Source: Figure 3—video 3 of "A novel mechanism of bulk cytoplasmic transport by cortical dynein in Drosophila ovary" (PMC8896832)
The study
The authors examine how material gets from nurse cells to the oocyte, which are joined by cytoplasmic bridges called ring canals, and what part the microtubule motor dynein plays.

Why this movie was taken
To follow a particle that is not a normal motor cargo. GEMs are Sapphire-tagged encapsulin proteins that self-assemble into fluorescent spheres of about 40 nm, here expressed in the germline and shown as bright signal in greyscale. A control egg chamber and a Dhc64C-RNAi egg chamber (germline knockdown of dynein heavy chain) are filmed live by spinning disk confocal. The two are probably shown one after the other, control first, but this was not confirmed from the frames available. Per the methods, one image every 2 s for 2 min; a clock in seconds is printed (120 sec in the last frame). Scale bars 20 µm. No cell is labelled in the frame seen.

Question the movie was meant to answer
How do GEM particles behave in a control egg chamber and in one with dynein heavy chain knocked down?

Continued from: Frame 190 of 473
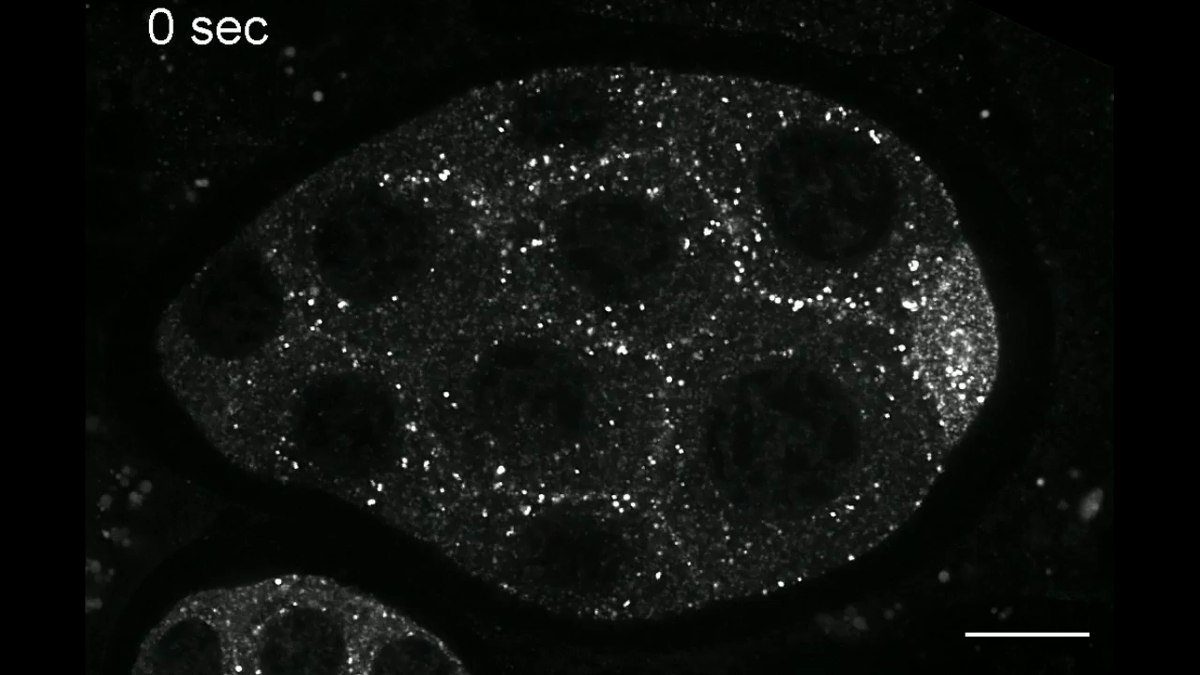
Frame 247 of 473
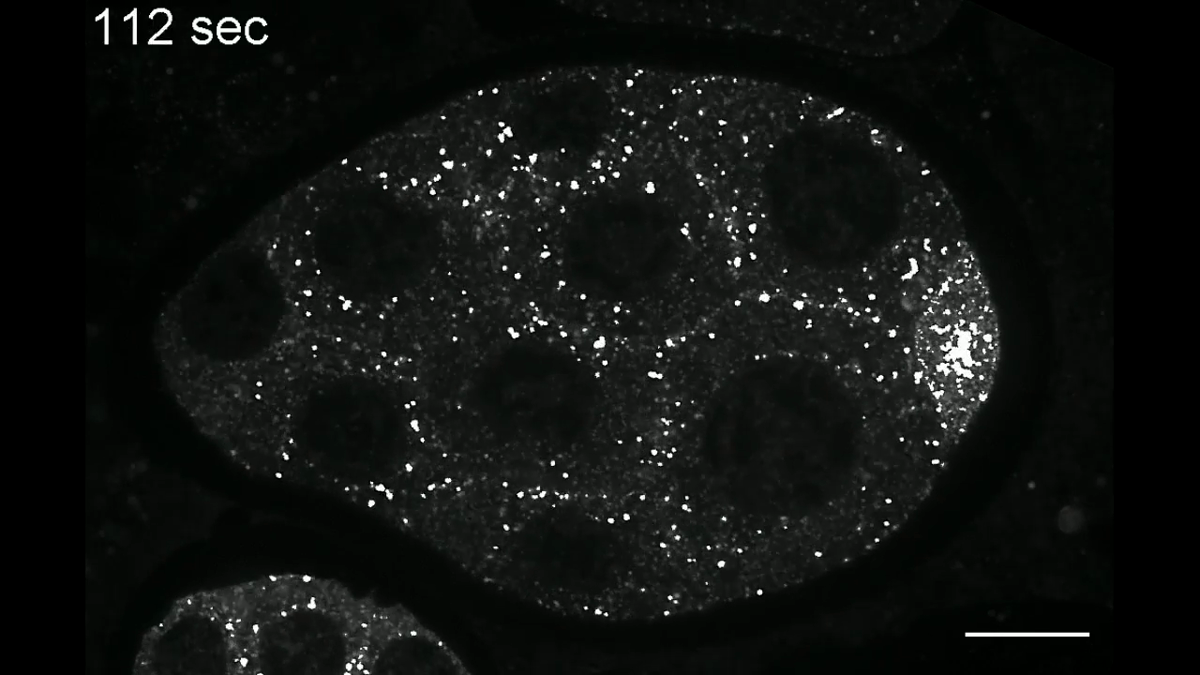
This is the same control germline replayed, so it gives a second look rather than independent evidence, and dynein's role remains untested.

The oocyte builds its central GEM mass steadily rather than in one burst: scattered clusters at 16 and 36 s become a loose group by 56 s, then a tighter one through 74, 92 and 112 s. Smaller bright clusters also multiply across the rest of the oocyte while the speckle between them weakens, as expected if GEMs aggregate throughout the cell and most strongly at its middle. Why the middle is favoured is unknown: it held the largest clusters at the start, and a microtubule network or weak current could help keep them there.

Merging also seems to occur outside that mass: just beside the oocyte's edge, separate clusters give way to an elongated clump by 112 s. The row between the posterior nurse cells has already lost much of its continuity by about 50 s, partly refills and still has a beaded stretch at 92 s, then is left with larger, wider-spaced clusters at 112 s. Its clusters shuttle and meet over a few micrometres without net progress toward the oocyte, and no continuous path from row to oocyte can be traced.

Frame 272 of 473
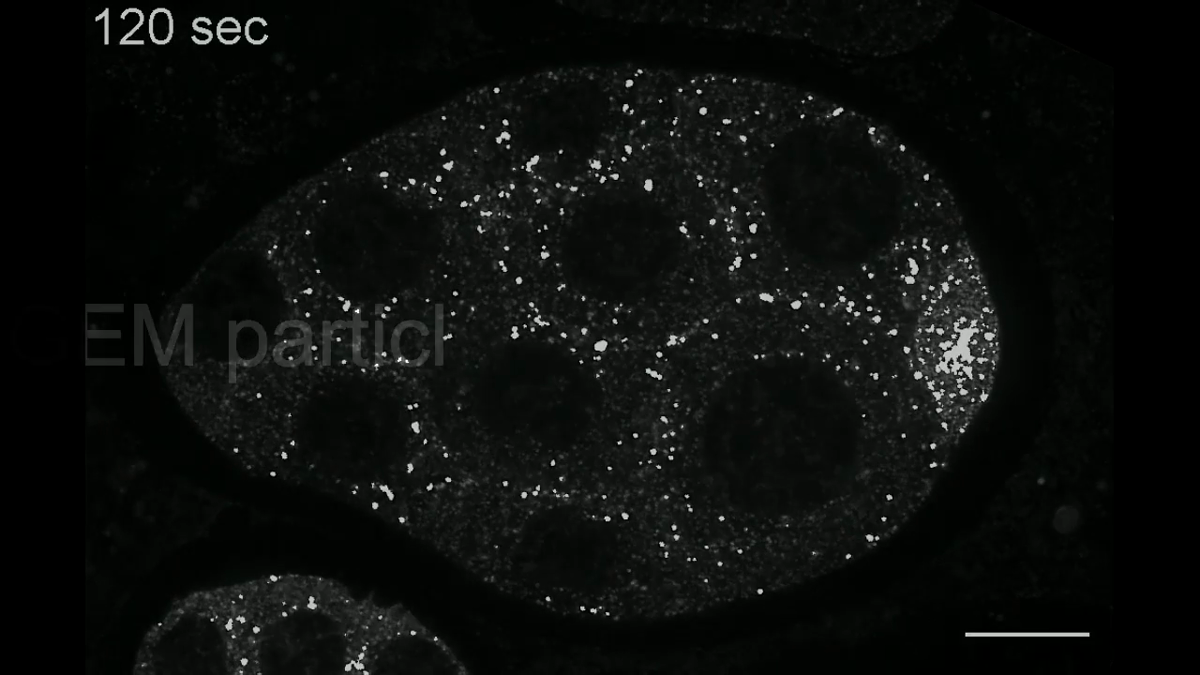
The control oocyte keeps its GEM clusters packed together over the last 8 s of the replay, and its central mass becomes slightly more continuous between 112 and 120 s, with arms reaching into the surrounding clusters. Its irregular shape suggests solid clusters touching or sticking rather than fusing like droplets, which would tend to round up, though saturated signal can visually bridge near neighbours.

The posterior nurse cells change little over the same 8 s. Along their shared border, the largest clusters shift by less than about half a micrometre, and only a few smaller ones near the oocyte rearrange. Most clusters elsewhere in the nurse cells also move less than that in 8 s, so the interval is too short to tell tethered clusters from slowly driven ones. No fresh procession toward the oocyte is visible.

After 120 s the image is simply held and fades, so its stillness is not biological. A new "GEM particl…" caption is appearing, perhaps introducing the dynein knockdown.

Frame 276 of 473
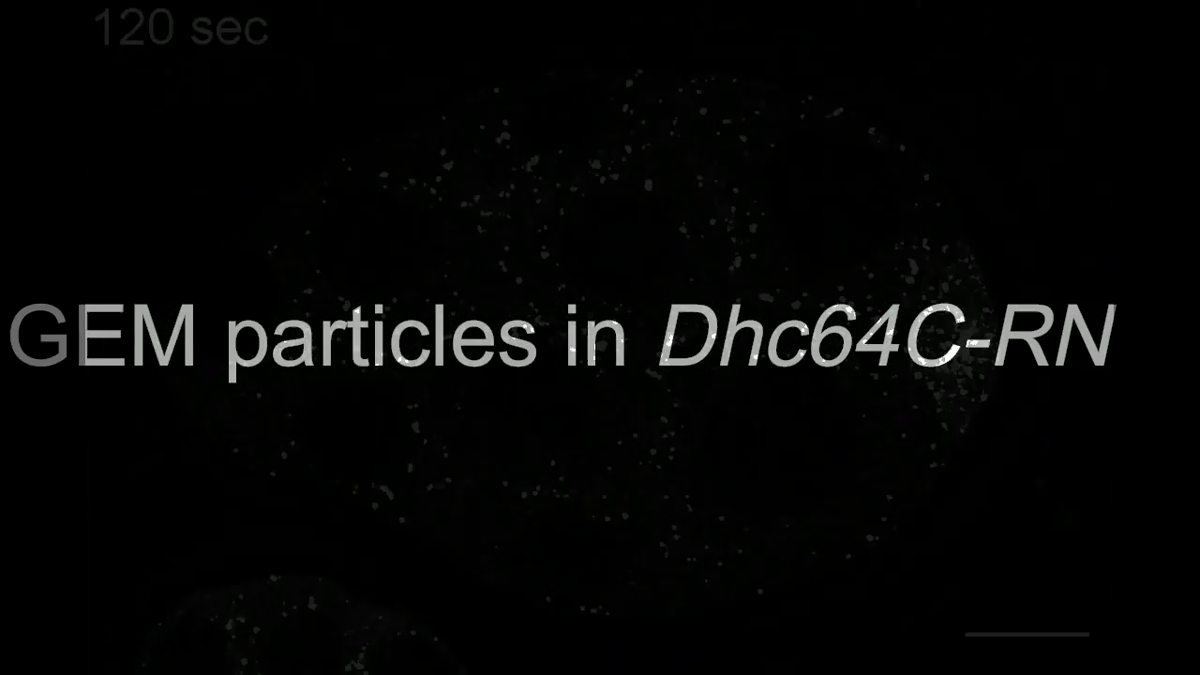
The control germline does nothing new here: its last 120 s image is fading out, so the loss of the fine GEM speckle before the large clusters is not disassembly. The caption, now "GEM particles in *Dhc64C-RN*", confirms that the dynein heavy chain knockdown comes next, so the order is control first.

The control sets two tests on different time scales. Its oocyte was already GEM-rich at 0 s, a state probably built up over hours; a knockdown oocyte without that enrichment would point to a long-term failure of supply or retention. Within 2 min, its nurse-cell clusters also changed places, some in straight runs, and its oocyte built a central mass; if knockdown clusters only jiggle in place, the force moving them now is probably missing. RNAi removes protein gradually, so neither result alone would separate a direct role for dynein from later changes in microtubules or growth.

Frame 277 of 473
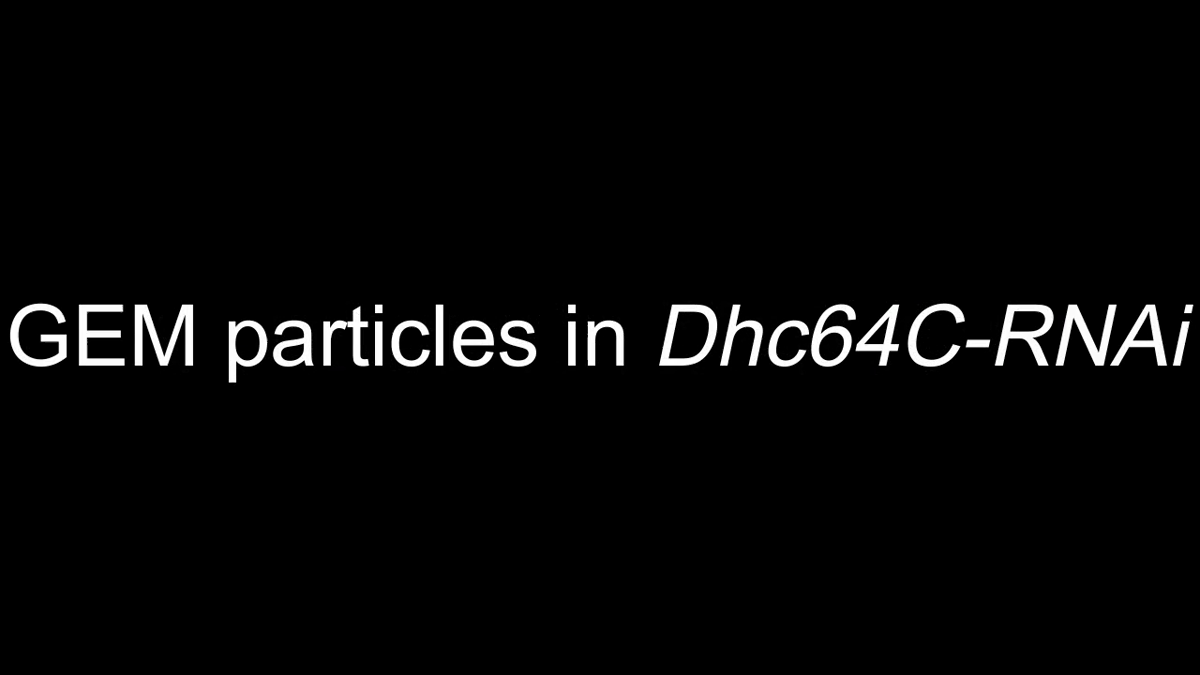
The dynein-depleted germline is not in view yet: the control has faded out completely and only the finished caption, "GEM particles in *Dhc64C-RNAi*", remains, so no particle behaviour can be read from this interval.

*Dhc64C* encodes the heavy chain of cytoplasmic dynein, so the knockdown targets the motor that works inside the cell rather than the dyneins of cilia and sperm tails.

One control for the coming comparison is cluster size. If GEMs are no longer moved out of the nurse cells, or no longer stirred, they may build up there and form clusters of a different size from the control's. Larger clusters would jiggle less and snag more easily in crowded cytoplasm, whatever happens to any flow. The fairest test is therefore to compare clusters of similar size, and the fine speckle if it can be resolved, against the nuclei in each genotype.

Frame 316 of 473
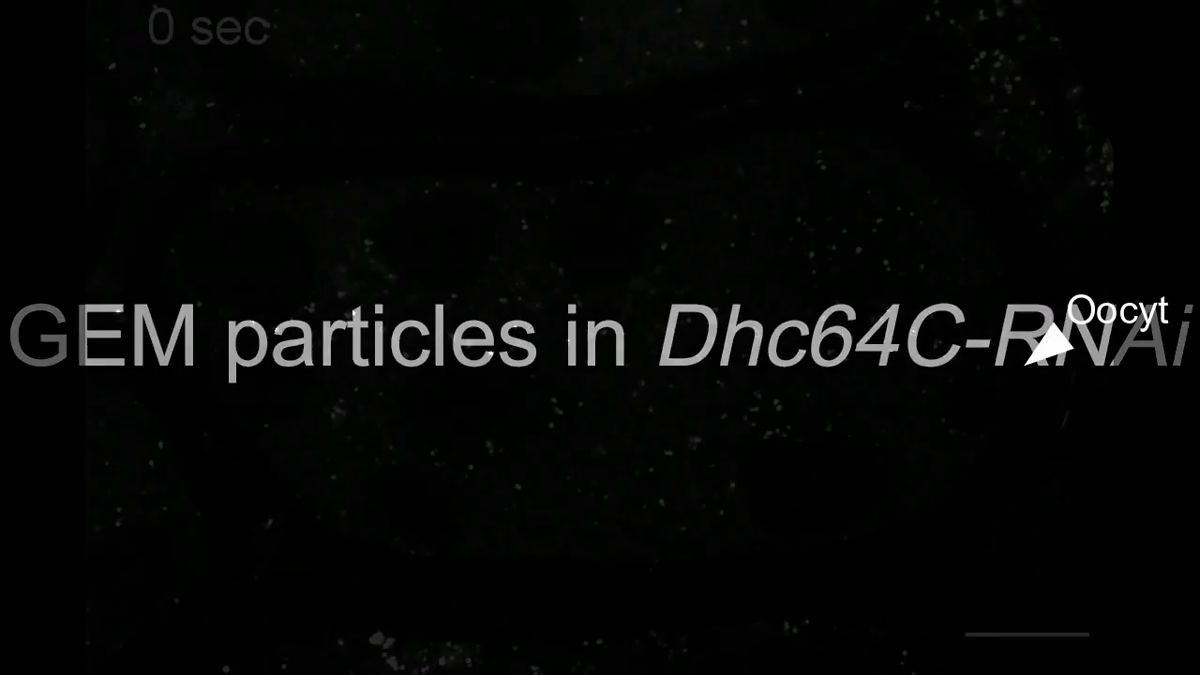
The dynein-depleted germline comes into view at 0 s, and its oocyte lacks the GEM-rich cap that marked the control oocyte from the start. The arrow places the oocyte at the posterior end, where few clusters can be made out, while small separate clusters are scattered through the nurse cells and their large nuclei stay dark. This hints at a long-term failure to supply or retain GEMs in the oocyte, the first of the two tests set by the control. The image is still fading in and the caption crosses the oocyte, so weak speckle there cannot be excluded.

The nurse-cell clusters show no obvious swelling or massive pile-up yet. They are typically about 0.7 µm across, as in the control at 0 s, so the control's clusters should be a fair match, although its largest ones are somewhat bigger. A smaller or poorly grown oocyte could also lower its GEM content. With only one time point, nothing can yet be said about movement.

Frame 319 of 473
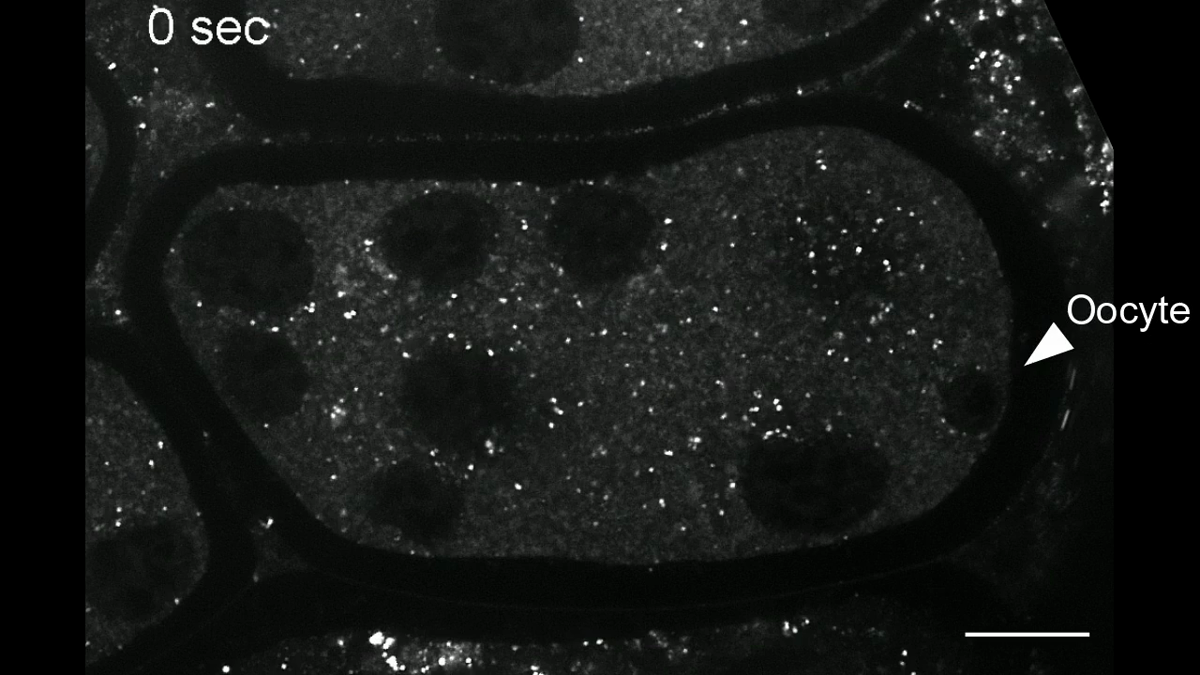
The dynein-depleted germline has not moved on in time, still at 0 s, but it is now clear enough to show that its posterior end contains GEMs without concentrating them. Fine speckle, the probable single or few particles, fills the cytoplasm at a similar level right up to the arrowed oocyte, so the oocyte is not empty, as the earlier view allowed, but it lacks the control's dense cap.

A dark nucleus about 9 µm across lies beside the arrow, against roughly 20 µm for the larger nurse-cell nuclei. It is probably the oocyte's, which would fit an oocyte that was specified but stayed small, though a nurse-cell nucleus cut near its edge could look the same. The whole germline is about 138 µm long, close to the control's 135 µm, so the missing cap is not explained simply by a smaller, younger chamber. Failed supply, failed retention and poor oocyte growth all remain possible.

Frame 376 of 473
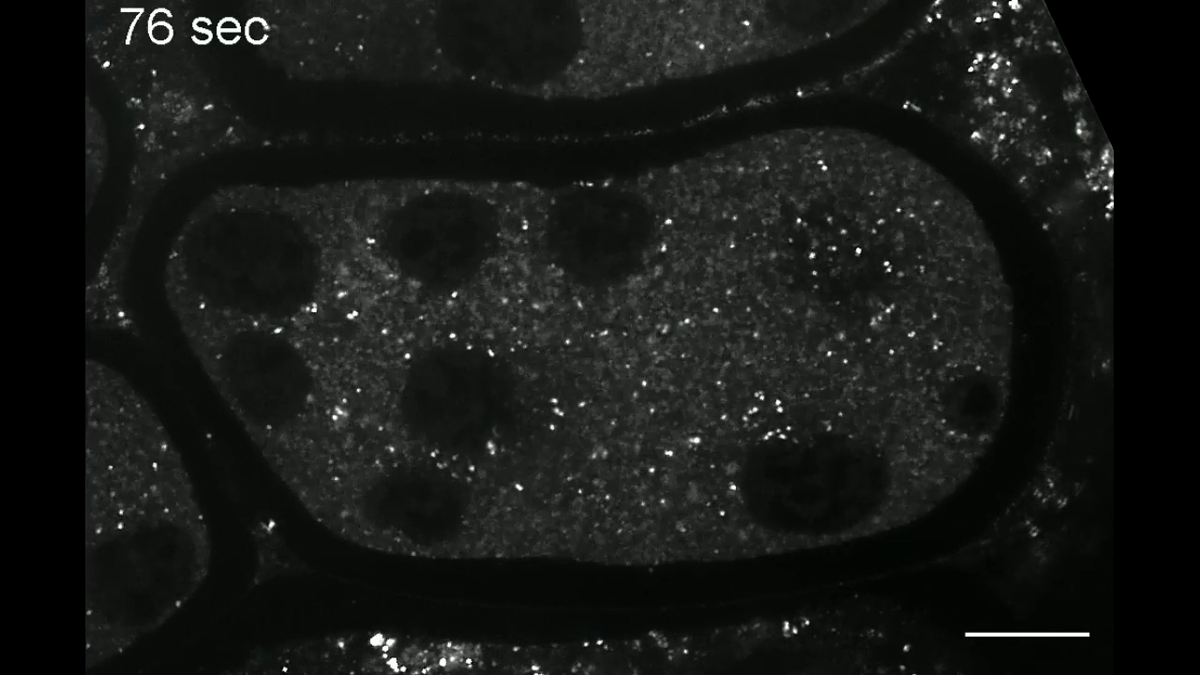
Without dynein heavy chain, the germline largely holds its GEM clusters in place. Between 0 and 76 s, the groups between the anterior nuclei and the arc beside the large posterior nucleus keep nearly the same spacing, and most recognisable clusters shift by no more than about half a micrometre. The control had visibly rearranged many clusters by 62 s. These clusters are of similar size, so larger particles are an unlikely explanation, and the result favours a dynein-dependent force that normally stirs or carries them.

The oocyte still builds no GEM-rich cap or central mass, so the second test set by the control now points the same way as the first. Outside the follicle layer, bright structures come and go, so the surrounding tissue is not simply frozen.

The fine speckle looks coarser later but cannot be followed reliably, so small GEMs may still diffuse. Clusters snagged in an altered microtubule or actin network could also stand still.

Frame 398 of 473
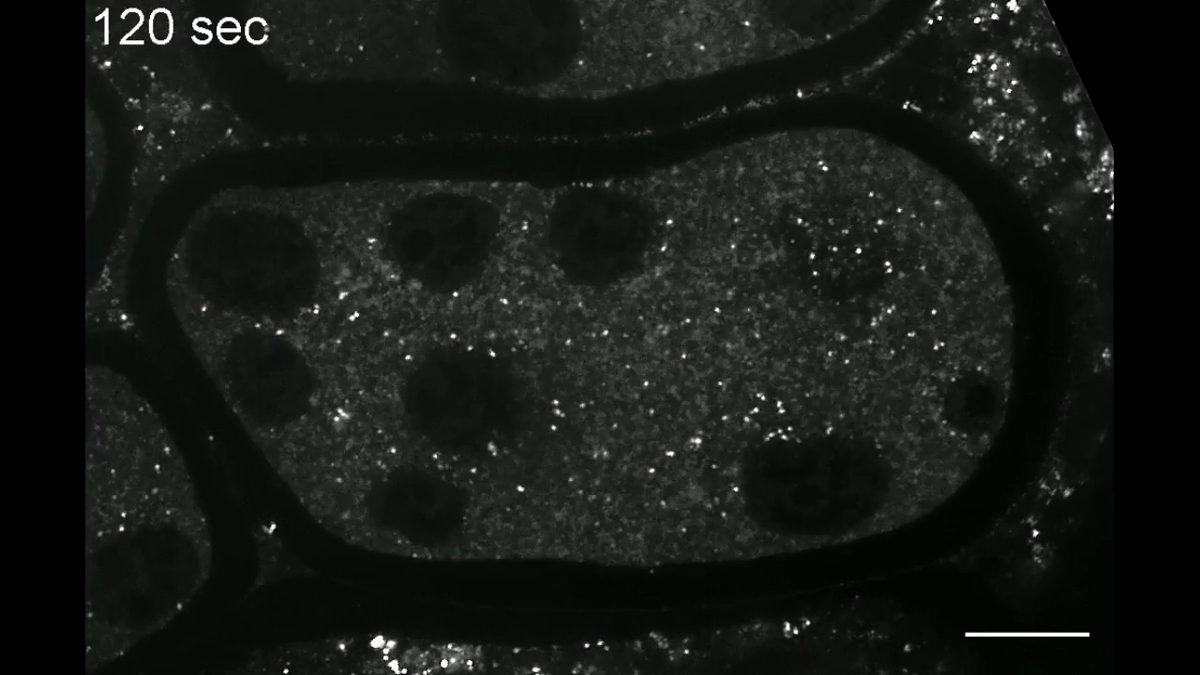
The dynein-depleted germline finishes its 2 min with its GEM clusters still held in place, and the posterior oocyte has gathered none. From 76 to 120 s, the arc above the large posterior nucleus and the group overlying its dim neighbour keep their patterns, shifting together by only 0.2 to 0.3 µm as the tissue creeps. That overlying group probably sits in cytoplasm above or below the nucleus, which is grazed by the optical section. None of the straight runs seen in the control appears.

Clusters a little under 1 µm across would wander more than 10 µm in water over 2 min, so these are probably caged by crowded cytoplasm or tethered, as well as lacking a drive. Such confinement makes diffusion a poor means of supplying the oocyte and strengthens the case for a dynein-dependent force, direct or indirect. The contrast is one of degree in the nurse cells, since some control clusters also stayed put.

The small posterior nucleus holds one compact dark body about 5 µm across, perhaps the oocyte's condensed chromatin, though a nucleolus or simply the deepest part of the nucleus could look the same.

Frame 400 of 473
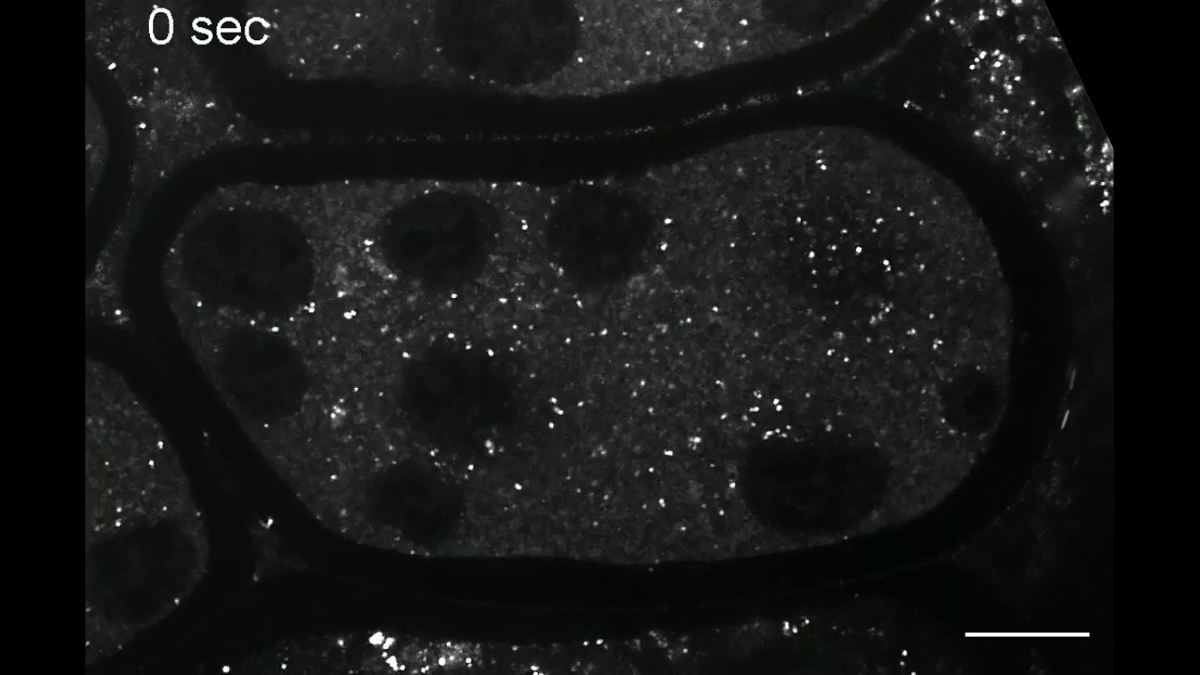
The dynein-depleted chamber is back at 0 s, so this is a replay, and it sets the start directly against the end of the knockdown recording. Over 2 min most of its GEM clusters barely travel: the bright ones over the dim posterior nucleus return almost exactly to the same places, most within about 0.3 µm, and the arc by the large nucleus keeps its pattern. The most anterior nuclei and nearby clusters differ by up to about 1 µm, but together, which fits slight tissue drift better than flow past the nuclei.

The oocyte has gained no central mass by 120 s, unlike the control's, which supports a dynein-dependent force but still does not show whether dynein acts directly. The fine speckle is brighter at 120 s in this germline, most clearly at its posterior end, but dimmer in one adjoining chamber and unchanged in another. Uniform display rescaling cannot produce that pattern; a slow change of focus or tilt is likelier than new GEMs within 2 min.

The dark body in the small posterior nucleus is about as dark at 0 s but stands out less against its dimmer surroundings, so its visibility is uncertain evidence of oocyte identity.

